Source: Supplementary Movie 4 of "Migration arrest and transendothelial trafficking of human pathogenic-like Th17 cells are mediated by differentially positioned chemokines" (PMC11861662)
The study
The authors sort CD4+ T cells from the blood of healthy human donors into subgroups by their surface chemokine receptors CCR6 and CCR2. They perfuse each subgroup over cultured human endothelial cells in a flow chamber and film how the T cells interact with the endothelium.

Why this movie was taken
It is one of a set of five, one per subgroup (naïve cells and four memory subgroups). This one shows the CCR6-high, CCR2-negative memory cells, with no inhibitor, from a representative donor. The endothelial layer is human umbilical vein endothelial cells (HUVECs) activated with TNF-α for 18–20 h. Imaging is greyscale DIC with a 20× objective; there is no fluorescent marker. Shear stress is 0.75 dyne/cm² for the first 4 min, to let T cells accumulate, then 3 dyne/cm² for 16 min. Single panel; the clock runs from 0 to about 20 min. Images were acquired at four per second; this file has 100 frames, so about 12 s apart if evenly spaced. Scale bar 100 µm.

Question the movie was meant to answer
How do T cells of this subgroup behave when they meet activated endothelium under flow, and where do they end up relative to the endothelial layer?

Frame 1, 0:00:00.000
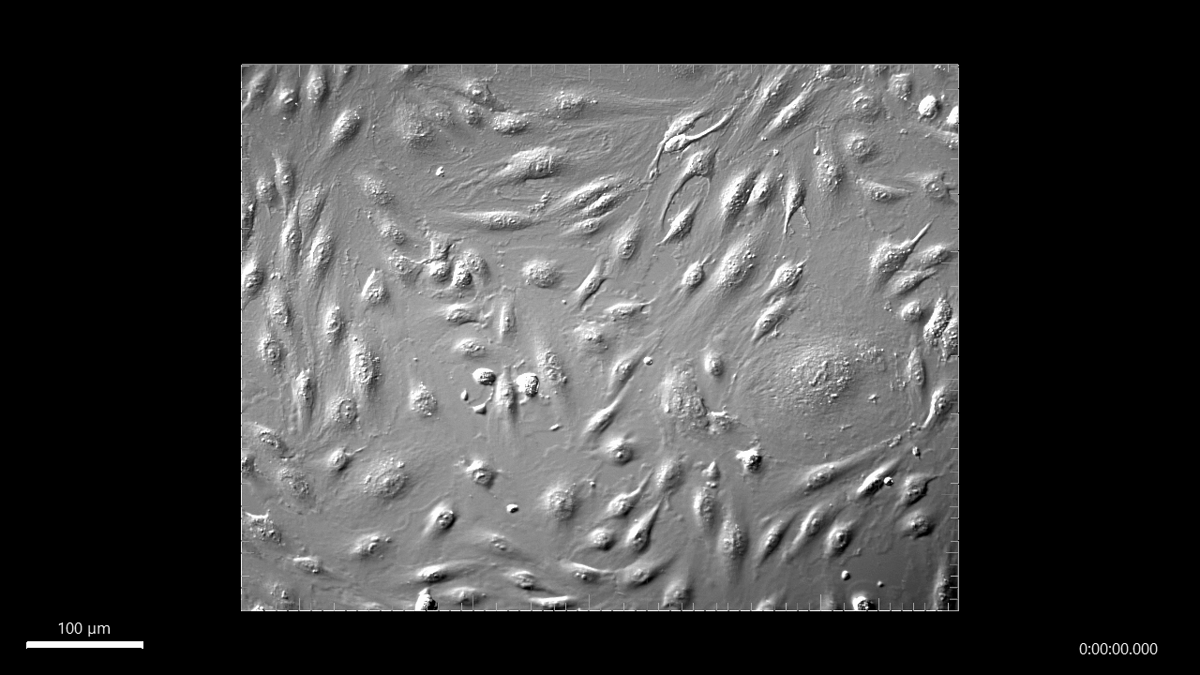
The system is a model of an inflamed vessel wall: a HUVEC monolayer, activated with TNF-α, over which CCR6-high, CCR2-negative memory CD4+ T cells will flow. From other work, TNF-α makes endothelium display E-selectin, VCAM-1 and ICAM-1 and present chemokines, including the CCR6 ligand CCL20 and the CCR2 ligand CCL2. Selectins and VCAM-1 slow T cells into rolling; chemokine signals then activate LFA-1 and VLA-4, so cells arrest, flatten, crawl and may cross the layer. The low-shear phase lets cells accumulate; the fourfold rise then tests whether their adhesion holds. With CCR2 absent, the movie asks how far this subgroup gets along that sequence.

For now the endothelium is essentially alone. HUVECs have thick, granular bodies around the nucleus and thin margins that spread between neighbours, so most junctions are hard to trace. Many are spindle-shaped, probably a response to TNF-α, with no single alignment to flow, and one is exceptionally broad and flat. A few compact, highly refractile bodies sit on or among them; these could be first-arriving T cells or rounded, dying endothelial cells, and only their later behaviour can tell. No clearly spread or crawling T cell is visible, making this the baseline for later arrivals.

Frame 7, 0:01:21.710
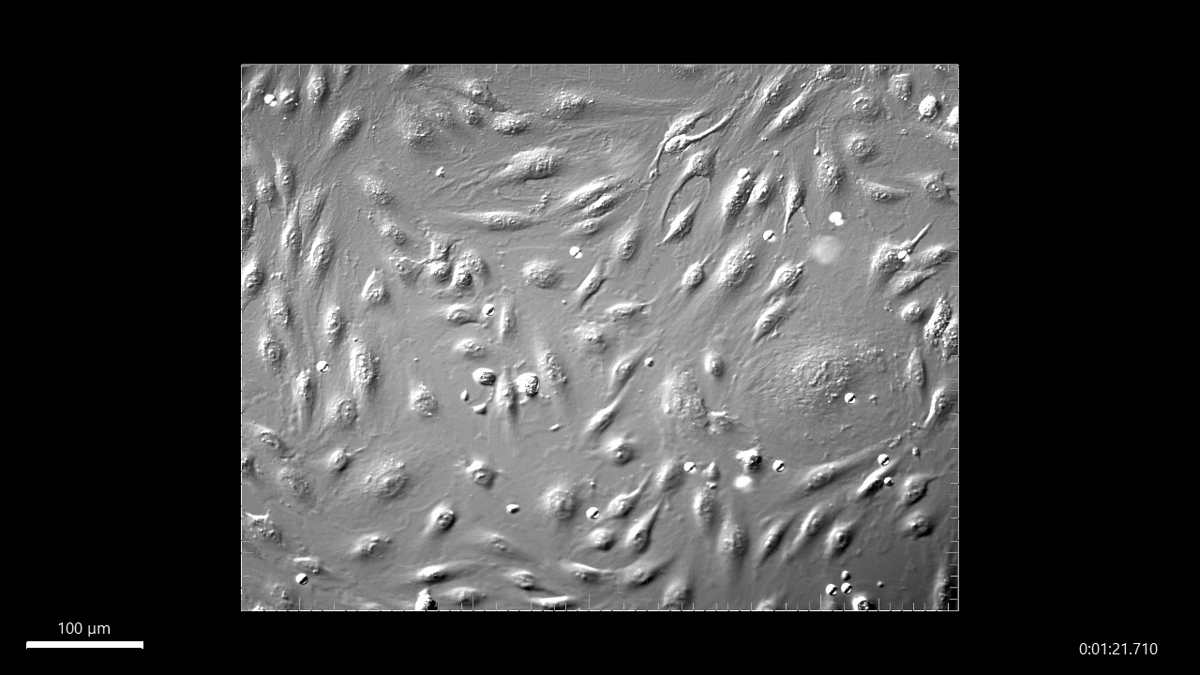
CCR6-high, CCR2-negative T cells have reached the endothelium and are starting to accumulate, still at low shear. A first smooth, round cell appears about 27 s in, a few more follow, and roughly 15 are scattered over the layer by 1:21, most absent 14 s earlier. Many early contacts are brief: cells seen at 0:54 beside a spindle-shaped HUVEC and the central cluster of refractile bodies are gone by 1:08, so they were probably rolling or passing. At least one behaves differently: a T cell on a granular HUVEC in the upper part of the field shifts several micrometres, then nearly stops, consistent with slow rolling giving way to arrest. E-selectin and VCAM-1 tethers followed by integrin activation would explain this, but neither is visible here. Blurred discs are cells still in the stream above the focal plane.

Nearly all T cells remain round and refractile, so none is clearly spread or transmigrating. The compact bodies present at the start have not moved, which favours rounded endothelial cells or remnants over early T cells.

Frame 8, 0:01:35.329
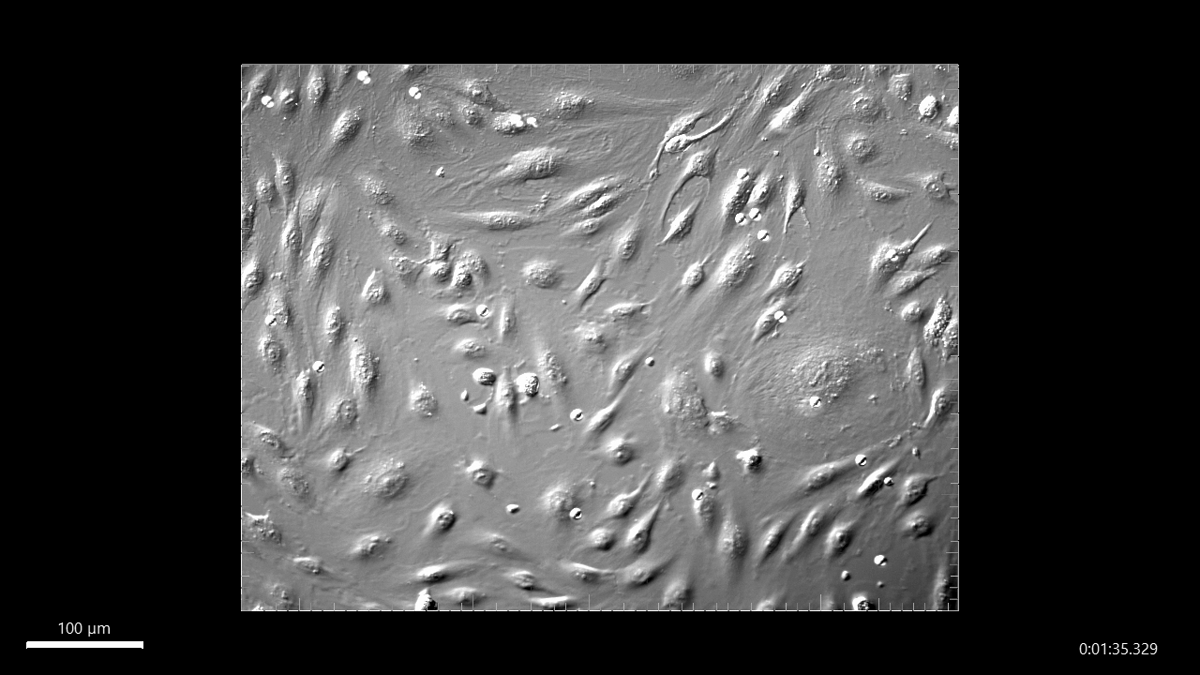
The T cells are now mostly in a slow-rolling phase, held to the endothelium by bonds that form and break. Several that can be matched across the 14 s have moved the same way, presumably downstream. One on the broad, flat HUVEC travelled about 30 µm (roughly 2 µm/s) and one beside a spindle-shaped neighbour about 20 µm, while others shifted only 3–9 µm. Cells carried freely, even at this low shear, would probably cross the whole field within seconds, so adhesion must be braking them. The spread in speed probably reflects how many selectin and VCAM-1 bonds each cell holds and how far its integrins have been activated.

The T cell on the granular HUVEC has not moved, strengthening the case for arrest. Three others now sit about 35–55 µm from it, displaced mainly across the direction of movement: one crept there, and two are newly there. Other cells have left, so capture is still partly reversible. All remain round, with no visible spreading or transmigration.

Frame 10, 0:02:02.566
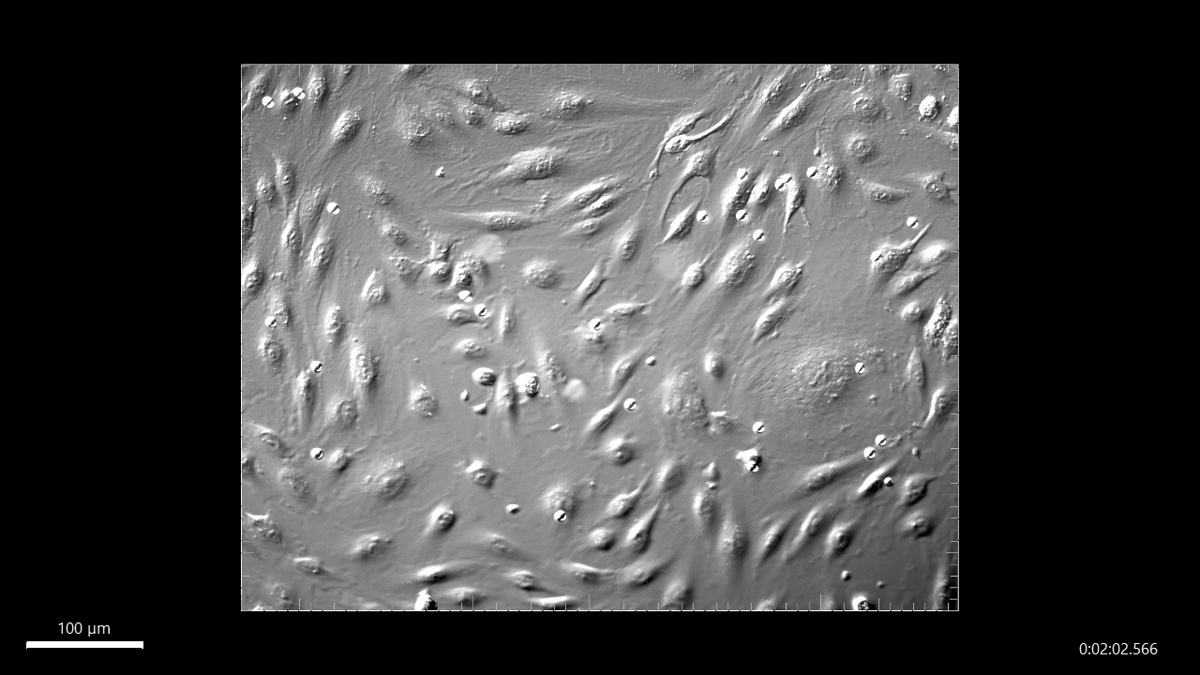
The T cell population is splitting into arresting and rolling cells, and more are now holding than before. Near the granular HUVEC, one cell beside the stationary T cell slowed from about 9 µm in the first 14 s to 3 µm in the next, and another stopped after a shift of about 3 µm. A cell lower in the field similarly went from about 10 µm to 4–5 µm. This braking fits chemokine-triggered integrin activation adding firmer bonds to selectin tethers, though the frames cannot identify the receptors.

Rolling continues alongside: one cell probably left the broad HUVEC and covered about 160 µm in 27 s, speeding up as it went, so some bonds remain too few or too short-lived to hold. These tracks share one direction, which marks the flow.

Roughly 25 cells are now in contact, up from about 20. They remain round and on top of the endothelium, with no clear spreading.

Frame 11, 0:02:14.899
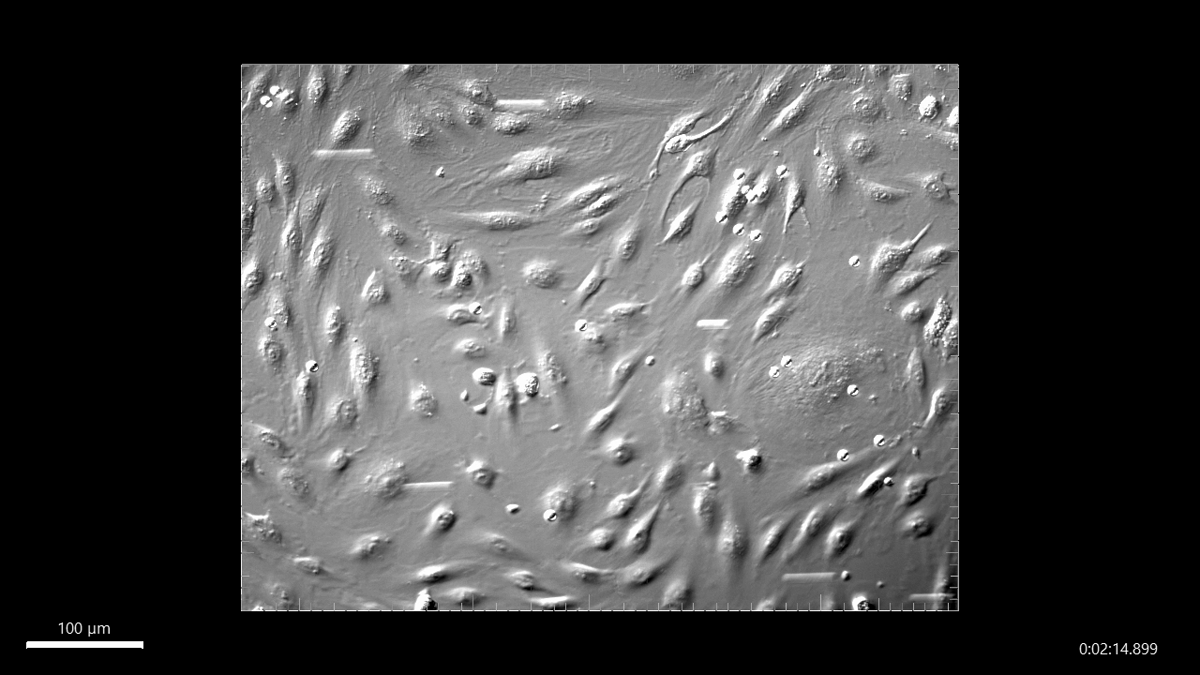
The T cells are still sorting into arresting and rolling cells, and free-flowing cells now show how strongly adhesion brakes the others. Several pass close to the endothelium as streaks about 30–50 µm long. At four frames per second, that means roughly 80 µm/s or more, against at most a few µm/s for rolling cells. The streaks lie along the rolling direction, so the tracks do follow the flow.

Near the granular HUVEC, two T cells shifted only about 2 µm, whereas others probably slid 15–30 µm downstream. About seven now gather on and around this HUVEC and its neighbour. This may mark a patch rich in E-selectin, VCAM-1 or chemokine, or bound T cells may be helping to catch others.

Elsewhere several cells have left, including one beside a spindle-shaped HUVEC, while others have landed on the broad HUVEC. Losses roughly match captures, so the bound number has not clearly risen. All remain round, without visible spreading or transmigration.

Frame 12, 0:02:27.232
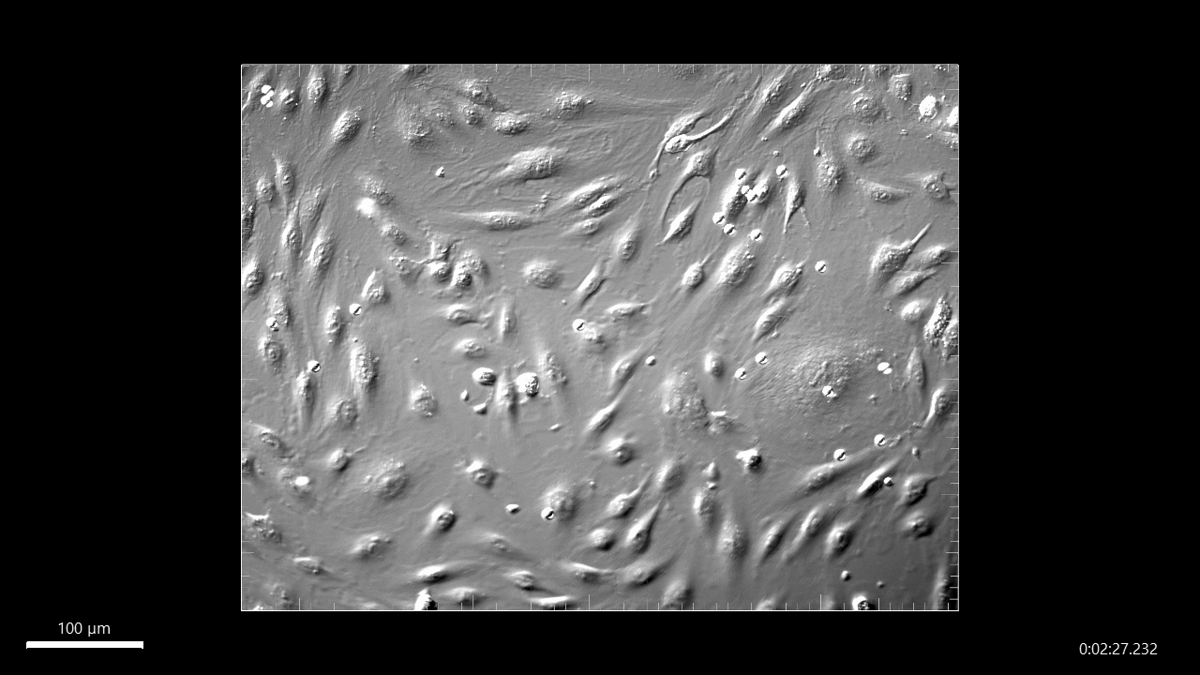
The endothelium now seems to be handling T cells differently from place to place, supporting arrest around the granular HUVEC and rolling over the broad one. Around the granular HUVEC most T cells hold within about 1 µm, one creeps about 3 µm and another about 8 µm downstream. On the broad HUVEC, three T cells instead advanced about 21, 21 and 28 µm in 12 s (roughly 1.7–2.3 µm/s), and one crossing the thin endothelium upstream of the spindle-shaped cells moved similarly. Such similar speeds suggest bonds that brake but do not lock, probably because selectin tethers are present while chemokine or integrin ligand is too sparse to trigger arrest. Differences between the T cells themselves could also contribute.

Position is not the whole story, since two T cells just below the broad HUVEC shifted 3 µm or less. A touching pair has newly appeared over its upstream side; whether it is bound is unclear. Contacting T cells remain round, without visible spreading or transmigration.

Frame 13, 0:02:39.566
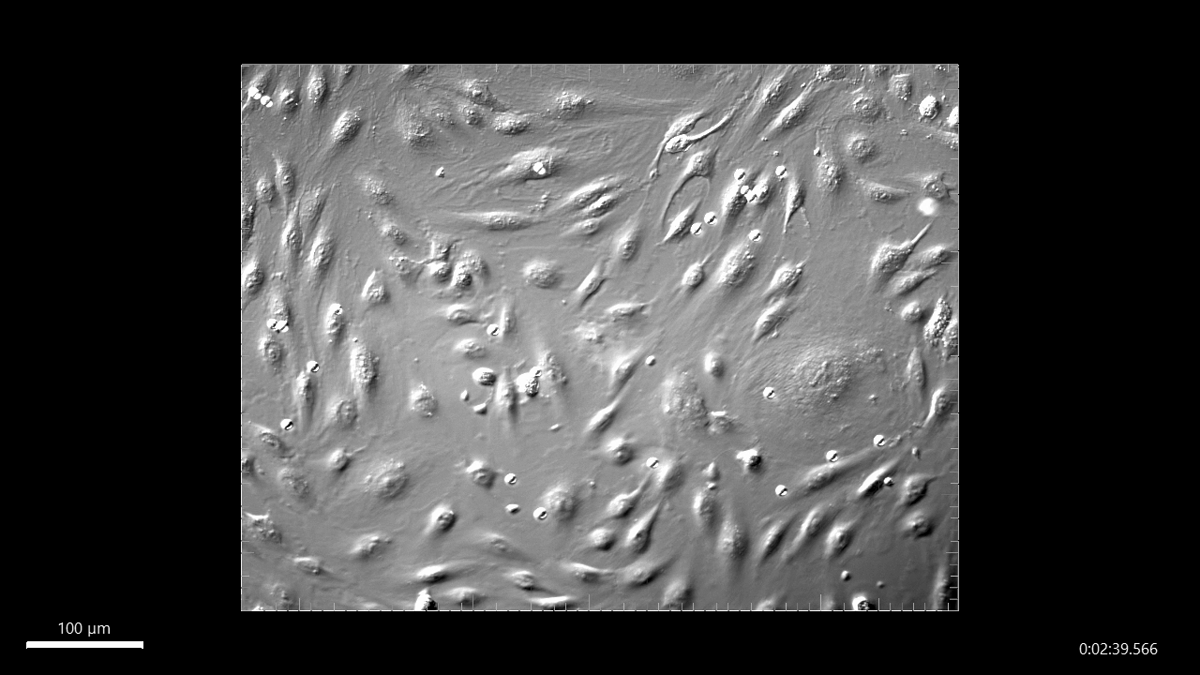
T cell adhesion is still a mix of firm arrest and reversible rolling, and arrest depends on more than location. Around the granular HUVEC, a core of T cells stays within about 1 µm, but two cells at its downstream edge slid on. The best match gives about 7 and 28 µm, with one overtaking the other; swapping their identities still gives at least 16 µm for each. Neighbours on similar endothelium can thus differ in bond strength, probably because each T cell has engaged different amounts of integrin, or because ligand is patchy on a fine scale. My contrast between arresting and rolling regions was therefore too sharp.

The broad HUVEC still holds T cells poorly: one probably rolled about 50 µm (roughly 4 µm/s), two others left its downstream edge, and the touching pair is gone, so it was not firmly bound. Below it, one T cell stays put while another creeps about 6 µm. New contacts elsewhere roughly replace the losses. All remain round, without visible spreading or transmigration.

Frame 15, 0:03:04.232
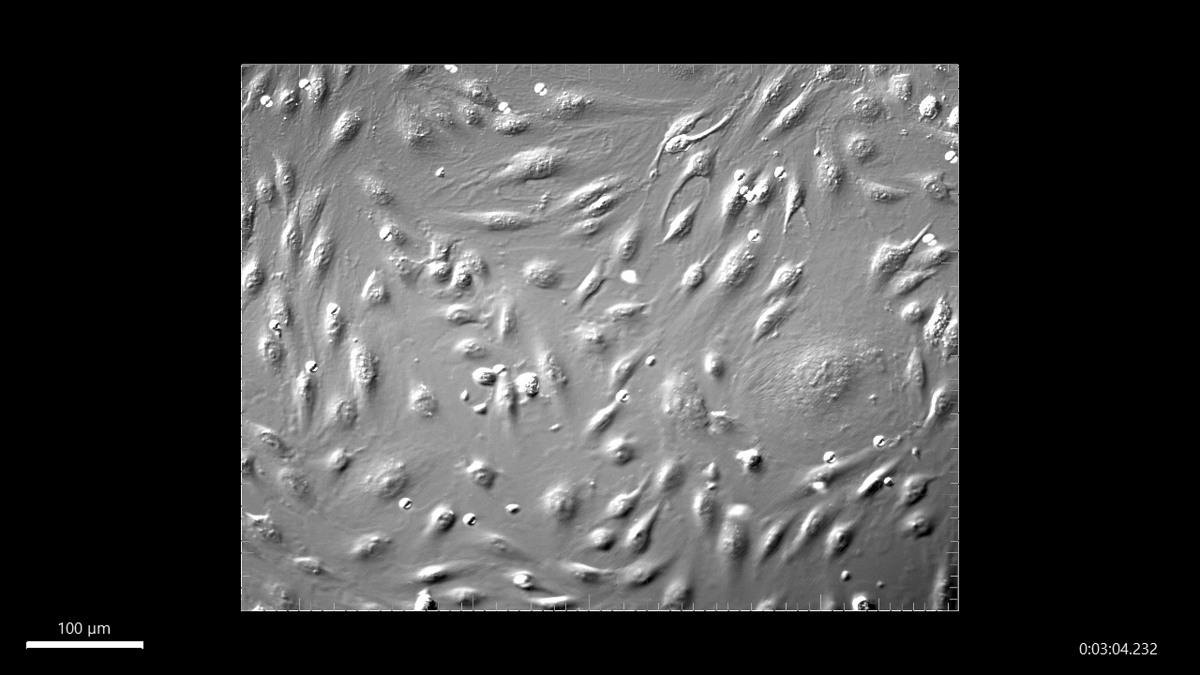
The T cell population is now dividing into a stable arrested core and a transient rolling fraction, still at low shear. Around the granular HUVEC the core has held position for another 25 s, whereas the two cells that slid off its downstream edge are gone within 12 s. Just below the broad HUVEC, one T cell stays fixed and its neighbour shifts only about 3 µm, then stops, as expected if integrin bonds are consolidating.

The broad HUVEC has lost its last clearly rolling cell. The best match covers about 95 µm in 12 s (roughly 8 µm/s), then about 30 µm in the next 12 s (2.6 µm/s) after reaching a granular HUVEC downstream. If it is the same cell, it was recaptured by better-adhering endothelium, so rolling cells probably sample several HUVECs before arresting or leaving.

Other rollers have detached, and new arrivals, mainly in the upper, downstream part of the layer, only roughly replace them. Most held cells remain round, but one arrested between two elongated HUVECs at the downstream side has pushed out a short process by about 2:52, the first sign of polarisation after arrest. None is visibly transmigrating.

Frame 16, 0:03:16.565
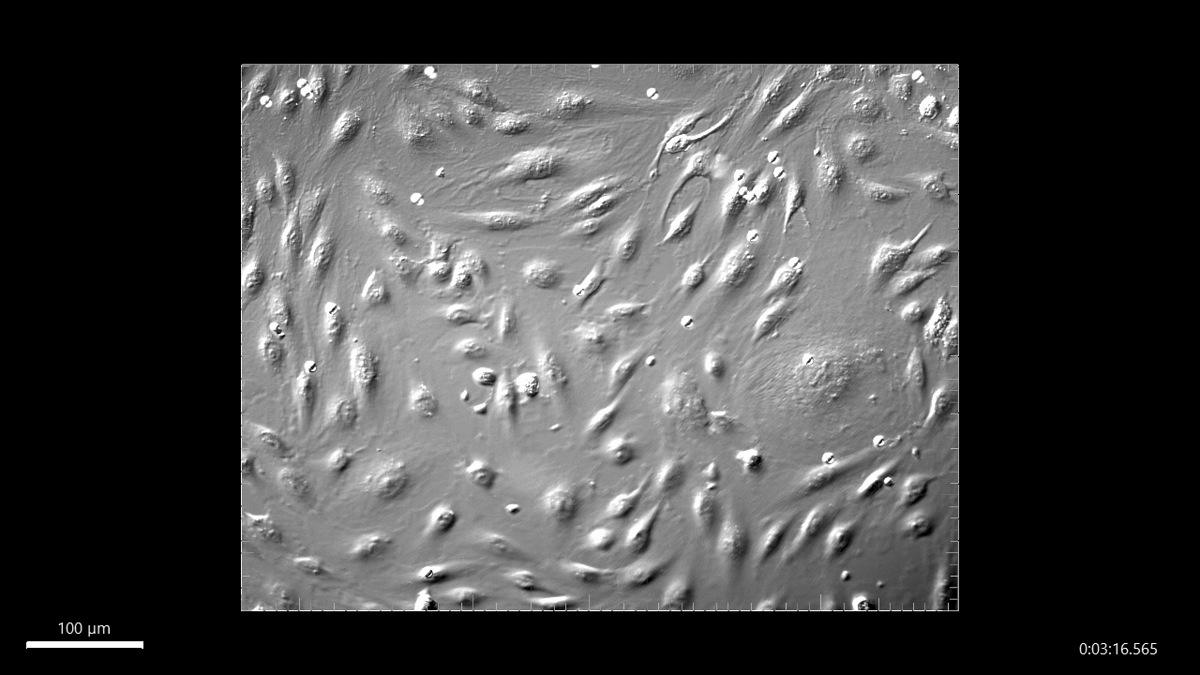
The T cell population keeps its split between a retained fraction and one that turns over, and the retained cells are not confined to one patch of endothelium. Around the granular HUVEC, the T cell core has held within about 2 µm for another 12 s, and one more cell now sits just beside it. The two below the broad HUVEC have also stopped, including the one that was creeping. Several others far from this patch, over elongated HUVECs at the side of the field, shifted only about 0–4 µm, so widespread endothelium can support arrest, probably through integrin bonds.

About ten other contacts vanished, including one at the tip of a spindle-shaped HUVEC, and a similar number appeared, one on the broad HUVEC. Some may be the same cells after rolling tens of micrometres; 12 s gaps cannot separate this from detachment and fresh capture. Bound numbers therefore look near steady state. Most retained cells remain round, but the one with a process between two elongated HUVECs has now lengthened obliquely to the flow, as expected when an arrested T cell polarises. No transmigration is visible.

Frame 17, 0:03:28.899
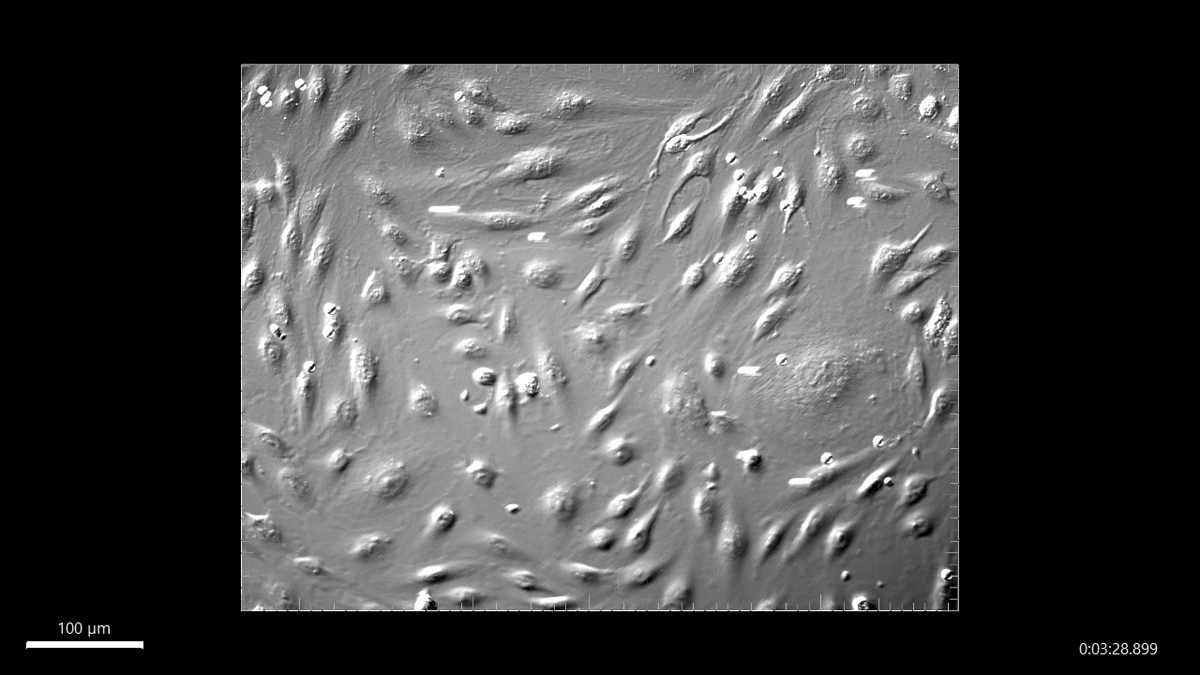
The T cells still divide into held cells and rollers, and the roller now on the broad HUVEC again fails to arrest. It moved about 22 µm downstream in 12 s (1.8 µm/s), matching earlier rollers there. Repeated rolling on this one endothelial cell makes a local shortage of integrin ligand or arrest chemokine more likely, though differences among T cells could still contribute.

By contrast, the core around the granular HUVEC and the T cells below the broad HUVEC shifted no more than about 2 µm. Beside the core, one T cell probably slid about 36 µm past it while its close neighbour stayed put, so proximity to arrested cells does not ensure arrest. Another contact appeared just upstream, on a tailed HUVEC.

Several contacts elsewhere were lost, including those on two elongated HUVECs, while others formed. Short streaks along the flow show unbound cells still passing, so supply continues. Most held cells remain round; the polarised one between two elongated HUVECs stays lengthened. No transmigration is visible.

